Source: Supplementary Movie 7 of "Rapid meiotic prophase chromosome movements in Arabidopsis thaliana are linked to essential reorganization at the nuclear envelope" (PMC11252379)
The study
The authors film living, dissected anthers by 3D confocal time-lapse microscopy, track centromeres in male meiocytes during meiotic prophase I, and examine the organisation of the nuclear envelope.

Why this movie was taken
It allows centromere and nuclear envelope markers to be compared in one nucleus. It shows a wild-type meiocyte; the text places this experiment at zygotene or pachytene. Two fusions share the green channel: GFP-CENH3 marks centromeres and SUN2-GFP marks a protein of the inner nuclear envelope. Magenta is NUP54-RFP, a nuclear pore marker. The matching figure uses maximum-intensity projections of z-stacks. The acquisition lasted 597 s; no clock is visible in the first and last frames. Scale bar 2 µm; it is drawn at different lengths in those two frames, so magnification may change. The last frame has coloured lines on black, probably the reconstructed centromere tracks; what each colour means is not stated. Whether the acquisition is replayed is unsure.

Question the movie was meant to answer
How do the positions of the centromeres and of the two nuclear envelope markers behave over time, relative to each other?

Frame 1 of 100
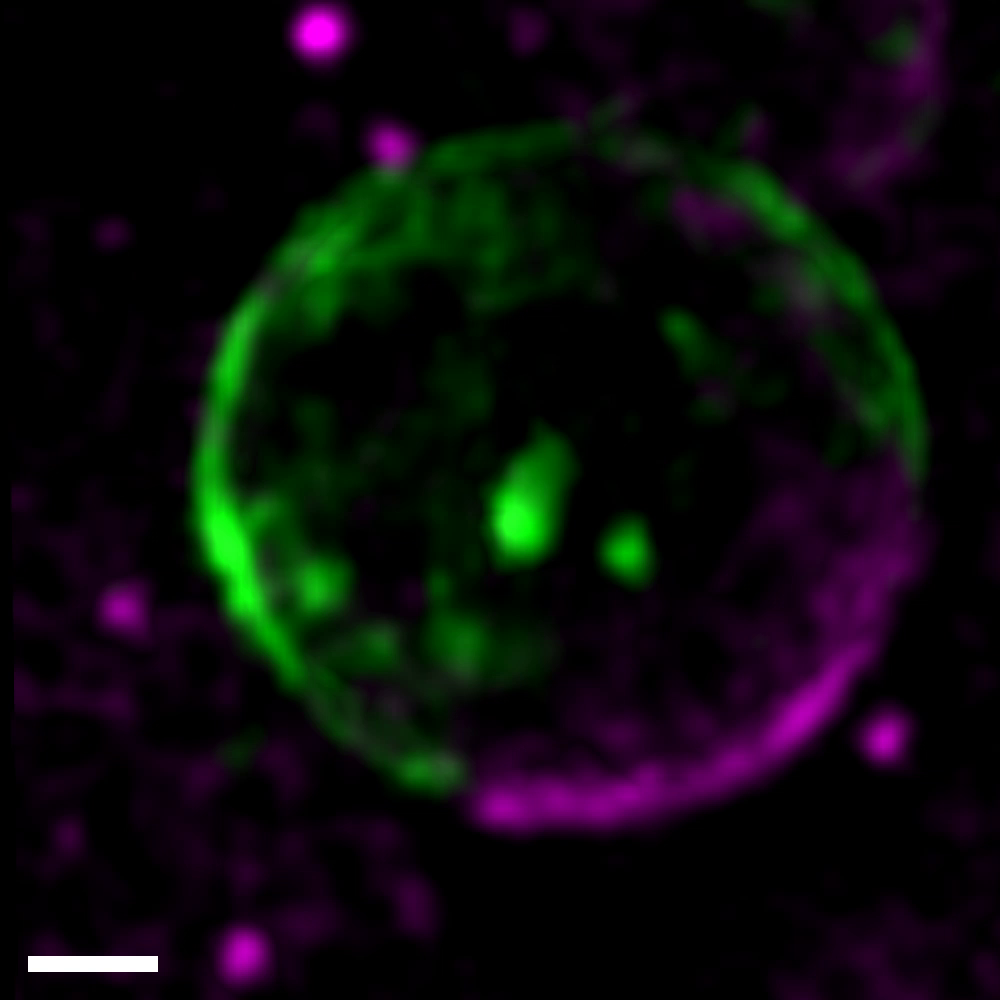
This is the nucleus of a male meiocyte in prophase I, when homologous chromosomes align and synapse. In meiosis generally, SUN proteins in the inner nuclear membrane bind KASH-domain partners in the outer membrane, so cytoskeletal forces in the cytoplasm can reach chromosomes tethered at the envelope and move them. Nuclear pores, reported here by NUP54, share that envelope. Filming centromeres (CENH3), SUN2 and NUP54 together asks whether centromeres move relative to the envelope domains, whether those domains themselves shift, or whether the whole nucleus simply turns.

At the start the envelope is already strongly polarised. SUN2 lines most of the nuclear rim, with a particularly strong stretch on one flank, while NUP54 forms a crescent along the remaining arc; the two change over abruptly, with only small areas of overlap. Compact spots inside the outline are probably centromeres, the brightest possibly two close together. Arabidopsis has ten, reduced to about five signals once homologues pair, but CENH3 and SUN2 share a channel, so the fainter patches could be SUN2 on the envelope above or below and I would not count them. If this is a projection, central spots may also lie against the envelope. NUP54-RFP spots outside the nucleus are of unknown identity. One frame cannot yet show motion.

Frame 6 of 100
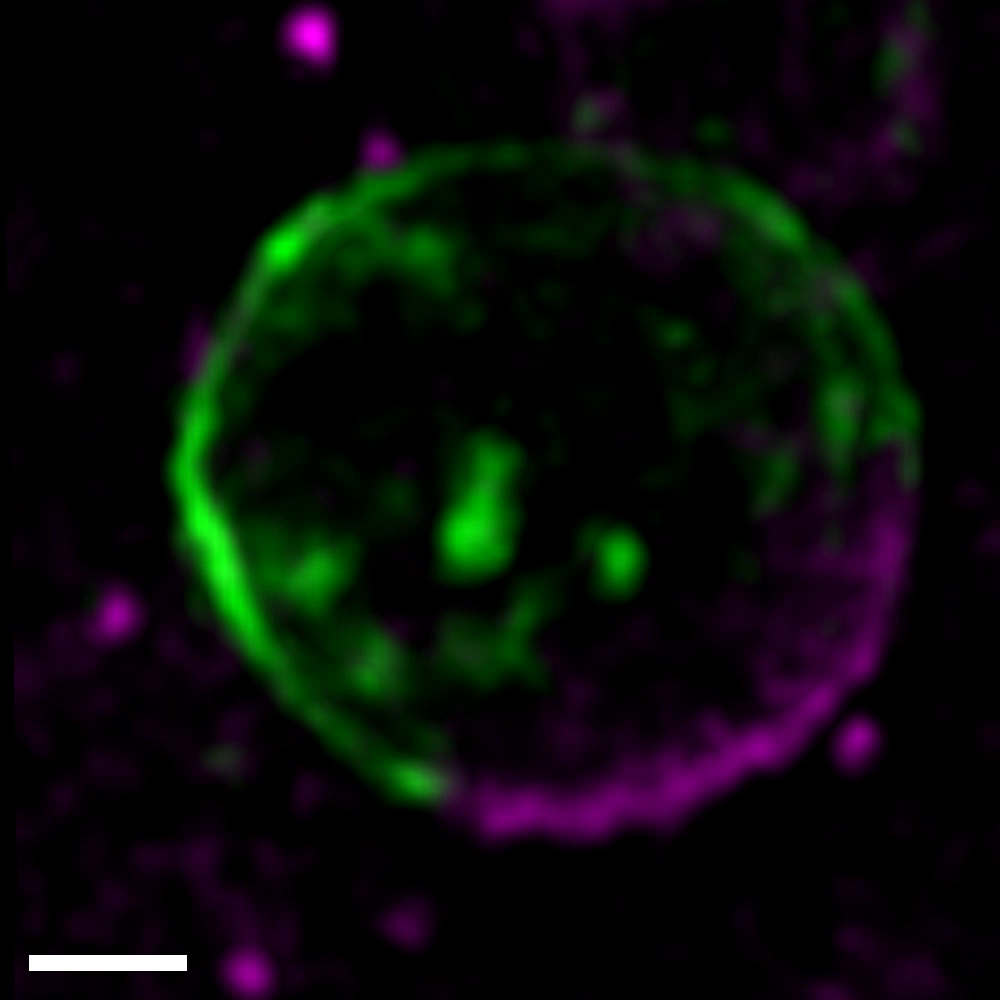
Individual centromeres are moving while the SUN2 and NUP54 domains keep their places, which argues against the whole nucleus simply turning in the viewed plane. The brightest CENH3 signal has travelled toward the flank where SUN2 is strongest, while its compact neighbour has barely shifted beyond the slight drift of the nucleus, so the gap between them has widened by roughly half a micrometre. Both SUN2–NUP54 boundaries remain almost where they were.

The bright signal has also drawn out into two lobes, consistent with two centromeres close together, though one stretched or tilted centromere would look similar. Unequal movement is what one expects if chromosomes are pulled separately, probably by cytoskeletal force passed through SUN proteins, but no linkage is visible here. A nucleus rolling in depth could also separate spots lying at different heights, and the faint SUN2 patches inside the outline have rearranged, so some tilt remains possible.

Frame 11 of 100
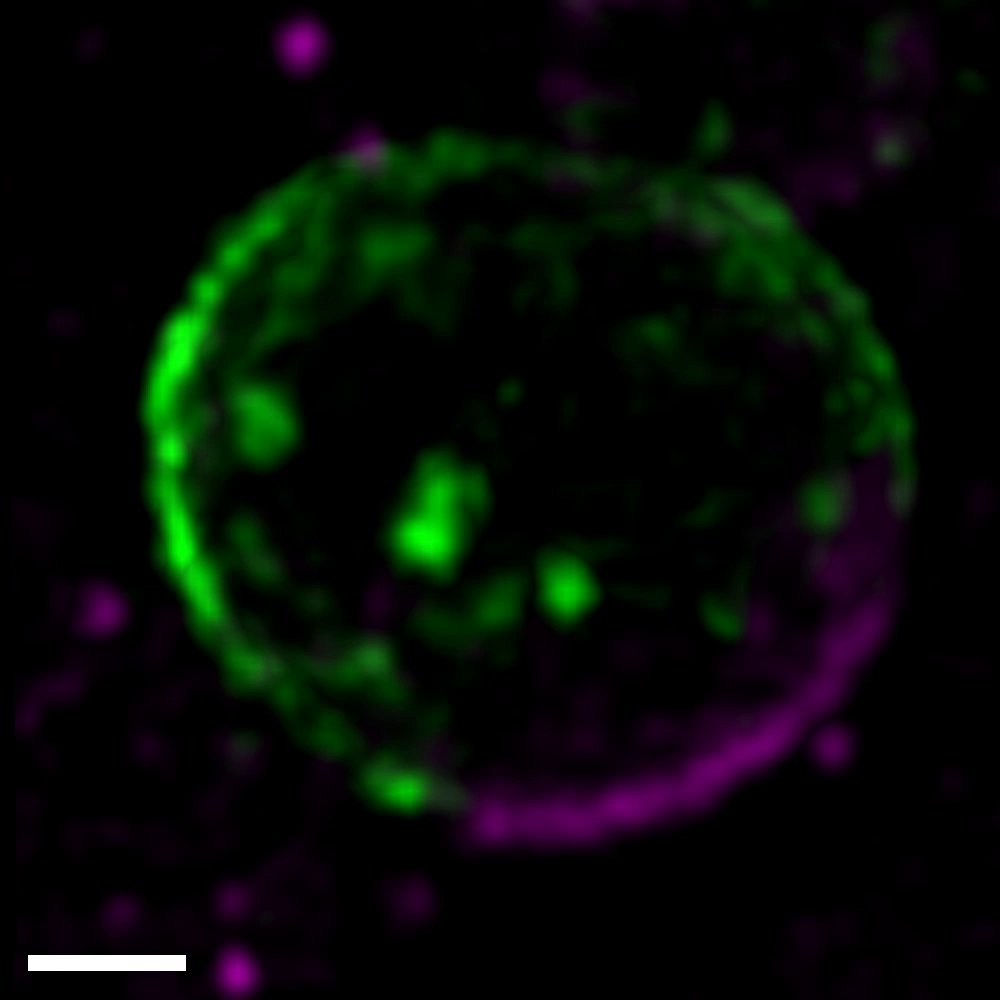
Several centromeres now seem to be carried together, in a circulating sense, while the SUN2 and NUP54 domains keep their boundaries almost in place. The two-lobed CENH3 signal and its compact neighbour both shift toward the strong SUN2 flank, by about 0.4 and 0.7 µm beyond the nucleus's own drift, and the gap between them barely changes. Along that flank a probable centromere moves away from the nearer boundary, becoming rounder. If it is one object it covers more than 1 µm, mostly in the last step, but sparse sampling and a faint patch left behind mean it could be a different spot. Across the nucleus, another spot just inside the rim slides about 1.2 µm the opposite way, right up to the boundary with NUP54. It could be a further centromere or a patch of SUN2.

These directions fit chromosomes turning together beneath a more stable envelope, perhaps driven through shared attachments, rather than only the separate pulling I stressed earlier. The brightest SUN2 on the flank also extends the same way, and the far-side spot may be SUN2, so some envelope material may follow. Movement in depth is unresolved.

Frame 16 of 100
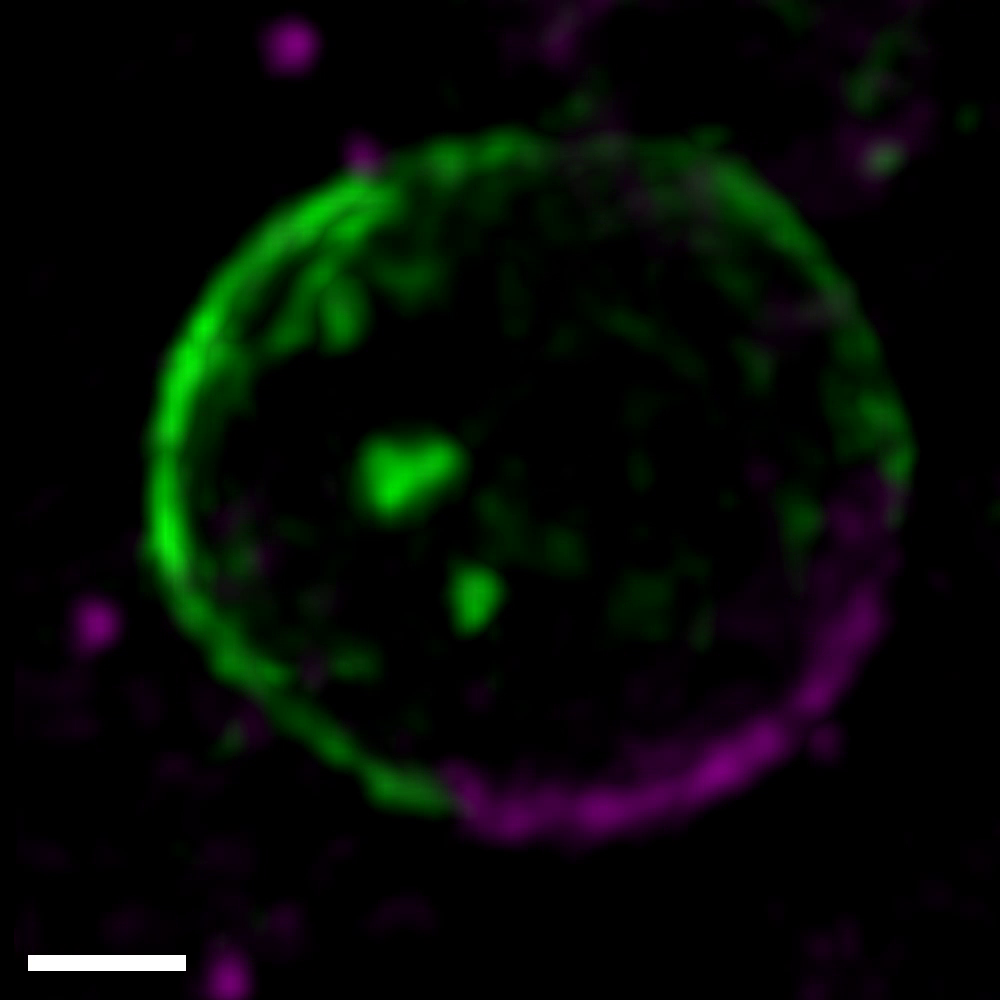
The centromeres are still circulating beneath an envelope pattern that barely turns. Three bright CENH3 signals advance clockwise in both recorded steps: the one beside the strong SUN2 flank runs along it for about 1.7 µm, the compact one covers about 1.2 µm and the two-lobed one about 0.6 µm. The last two stay nearly the same distance apart while the line joining them swings by roughly 30°, and the two-lobed signal tilts the same way. Both SUN2–NUP54 boundaries stay put, so in this plane the chromosomes turn relative to the domains.

The flank spot's steady progress also makes the single-object reading from my last note more likely. Unequal travel argues against a perfectly rigid turn, although different depths could contribute. Probably cytoskeletal force moves attachments through the membrane and drags linked chromosomes along. The strong SUN2 stretch again extends in the direction of travel, so SUN2 may redistribute within its domain.

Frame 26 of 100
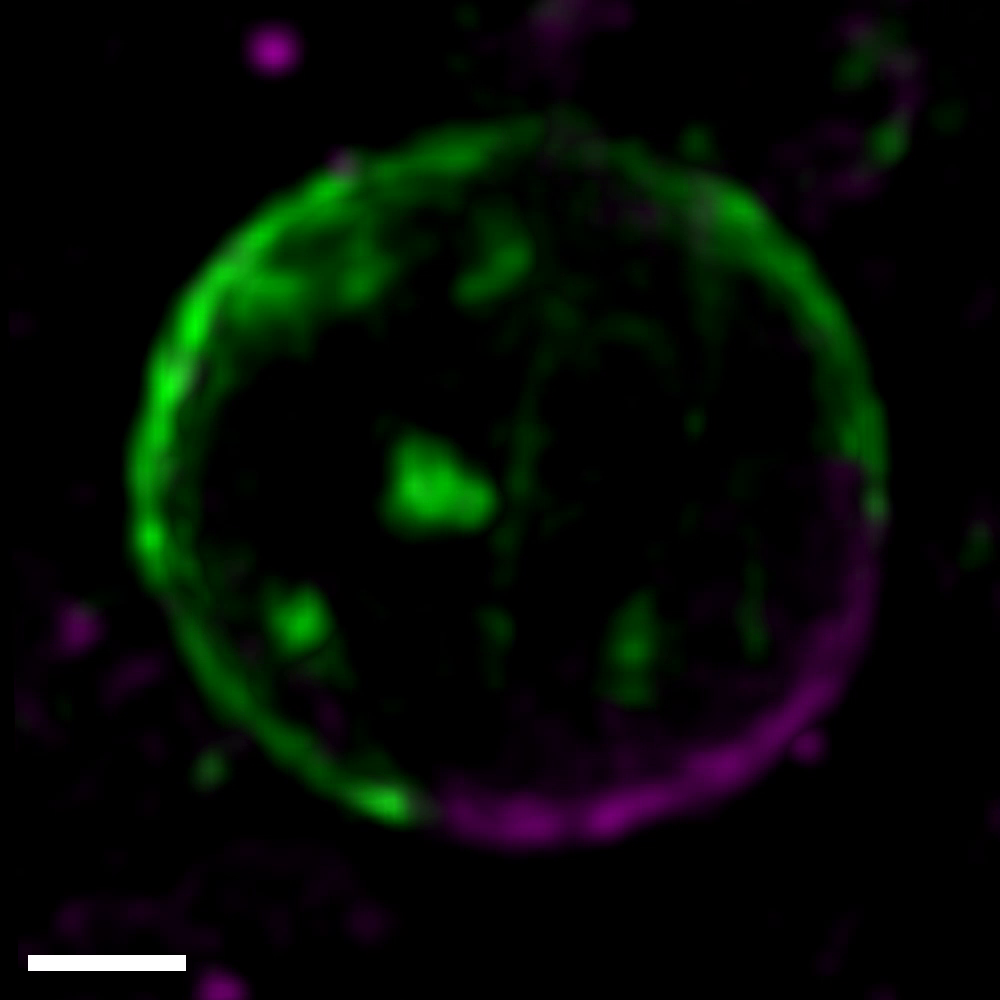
Individual centromeres keep circulating beneath SUN2 and NUP54 domains that hold their places, but they no longer travel as a near-rigid set. The compact CENH3 signal moves clockwise by about 2 µm after correcting for nuclear drift, in steady steps toward the SUN2-lined side, while the bright lobed signal turns clockwise and shifts about 0.7 µm inward, away from the strong flank. Their separation grows from roughly 1.8 to 2.4 µm, so the near-constant spacing I noted earlier was temporary.

These centromeres are probably towed through separate or loosely coupled attachments, with flexible chromatin between them, although movement in depth could account for part of the difference. The lobed signal looks three-cornered at times, as overlapping centromeres might while reorienting. A spot that emerges from the SUN2 haze on the upper side, about 2 µm farther clockwise, is probably the flank centromere, though the overlap leaves some doubt.

Both SUN2–NUP54 boundaries stay put, yet the faint spot that had reached one of them now slips about 1.4 µm clockwise inside the NUP54 crescent. If it is a centromere, the pore-rich side is open to passage; if it is SUN2, a small patch has left its domain. The strong SUN2 stretch becomes more diffuse inward without clearly advancing.

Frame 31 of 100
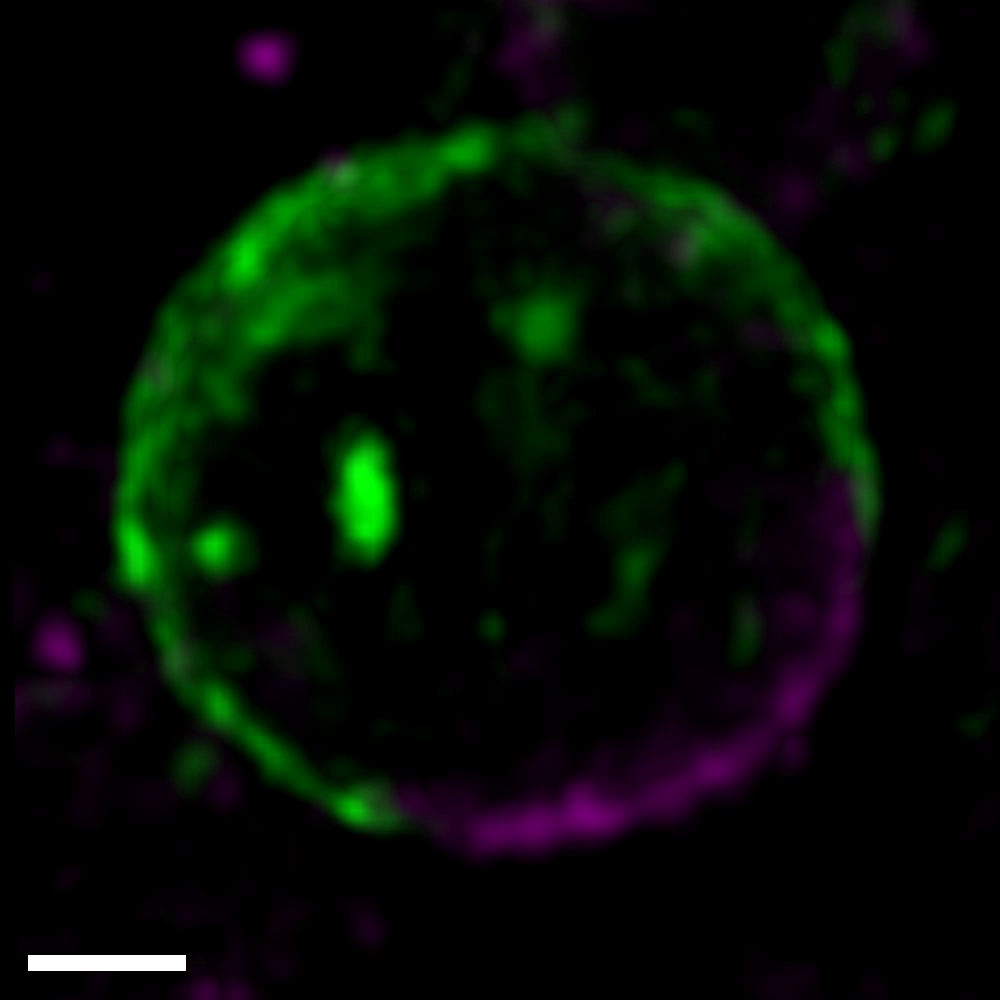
The centromeres keep circulating beneath the envelope, and the clockwise turn speeds up in the second of two recorded steps. After allowing for drift, the compact CENH3 signal climbs about 1.3 µm along the SUN2-lined flank, while the bright lobed signal reverses its earlier inward drift and moves about 0.8 µm toward that flank. Their gap narrows from 2.4 to about 2.0 µm and the line joining them swings by roughly 25°, so the separation in my last note was partly reversible, as expected if flexible chromatin links separately pulled chromosomes.

The lobed signal goes from three-cornered to a tilted rod, then turns upright, fitting two close centromeres reorienting together. A fainter spot on the far side moves about 1 µm, also clockwise, but one near the NUP54 crescent shifts inward instead and may be SUN2 or moving in depth.

The SUN2–NUP54 boundaries move at most about 0.3 µm. The strong SUN2 stretch becomes broader and dimmer, through redistribution or slight tilting.

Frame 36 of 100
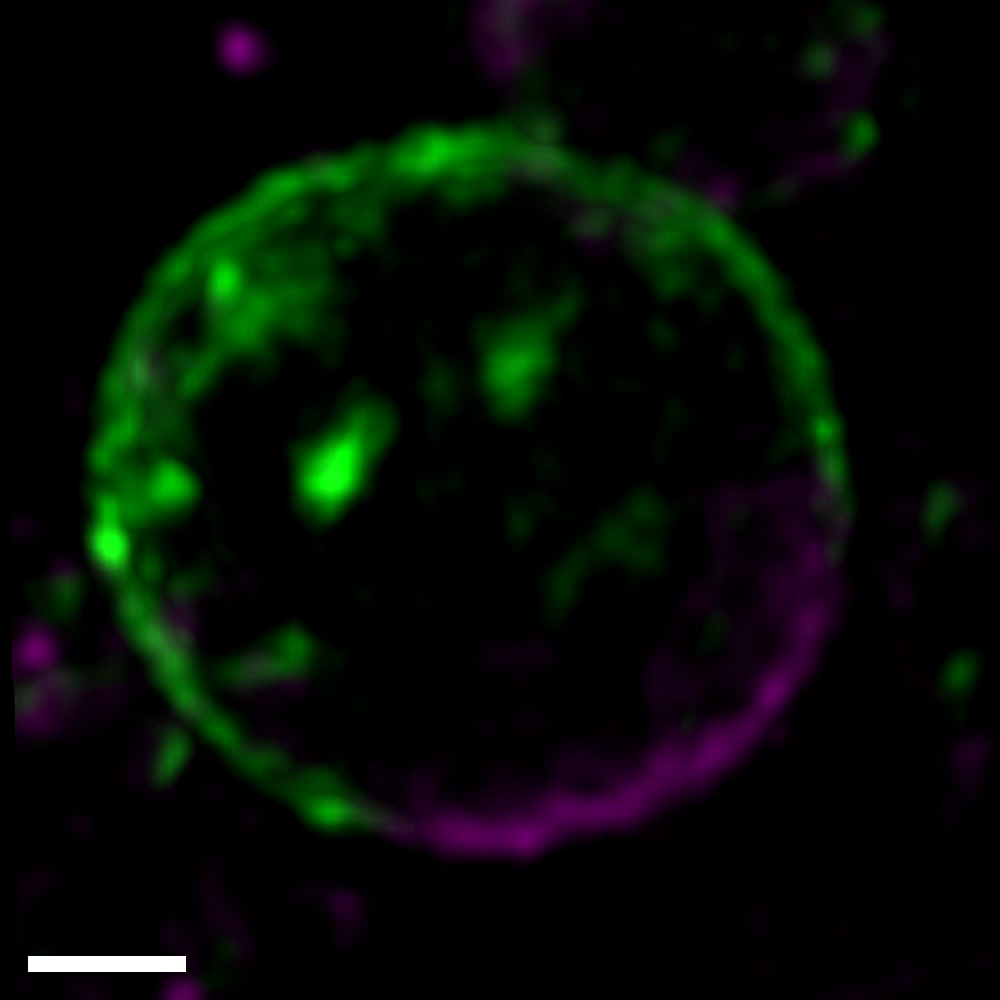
The clockwise circulation slows, while the bright lobed CENH3 signal keeps turning. After allowing for drift, the compact centromere moves about 0.8 µm up the SUN2-lined flank and very slightly closer to the rim, most of it in the first of two recorded steps. The lobed signal shifts only about 0.4 µm but tilts clockwise by some 35°, so its two probable centromeres reorient with little travel. Their gap stays near 2.1 µm. The slowdown may mean weaker force or rising drag; these images cannot say which.

A bright spot in the rim barely moves while the compact centromere passes it, so it is probably SUN2, and this favours centromeres sliding past the envelope pattern. The fainter spot on the far side now moves inward rather than clockwise, and an elongated patch appears near the lower flank. Movement in depth could explain both. The SUN2–NUP54 boundaries stay within about 0.3 µm, though NUP54 signal spreads slightly inward beside one boundary, as slight tilting would produce.

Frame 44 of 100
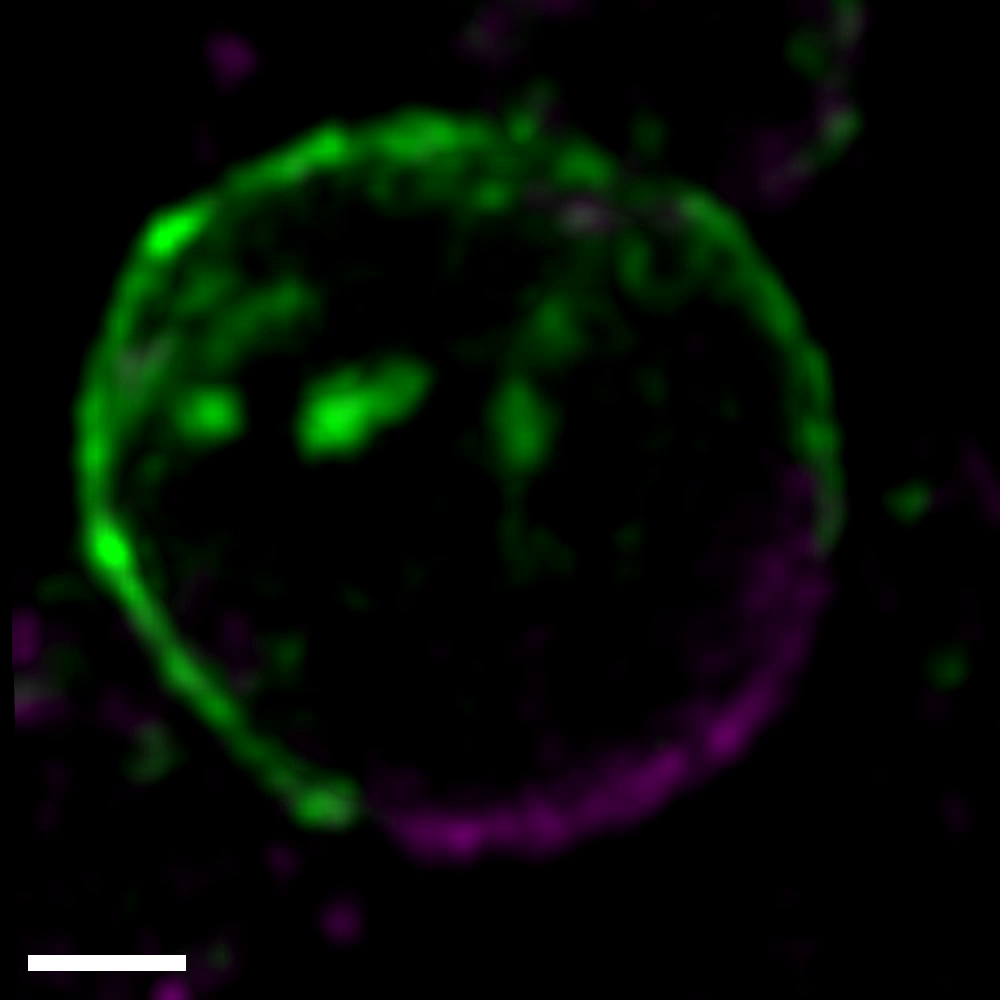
The centromeres pause and then surge again, and the clockwise circulation resumes. The compact CENH3 signal barely moves in the first of three recorded steps, then covers most of its roughly 1 µm in the last; the rim SUN2 spot beside it stays put. This intermittent pace fits cytoskeletal pulling that engages and releases, though changing drag would look similar.

The compact centromere also leaves the rim by about 0.5 µm, either detaching inward or following the curved envelope in depth. The lobed signal shifts about 0.6 µm and tilts clockwise by another 30°, with its two lobes separating more clearly, and the gap to its neighbour shrinks to about 1.7 µm. The third interior spot moves inward by nearly 1 µm. It stays compact and distinct at every step, so it is probably a centromere; the faint strand trailing from it toward the rim could be SUN2 on the overlying envelope.

The SUN2–NUP54 boundaries stay within about 0.5 µm, while SUN2 brightens locally at the upper flank and the lower flank straightens, so the envelope deforms slightly without turning.

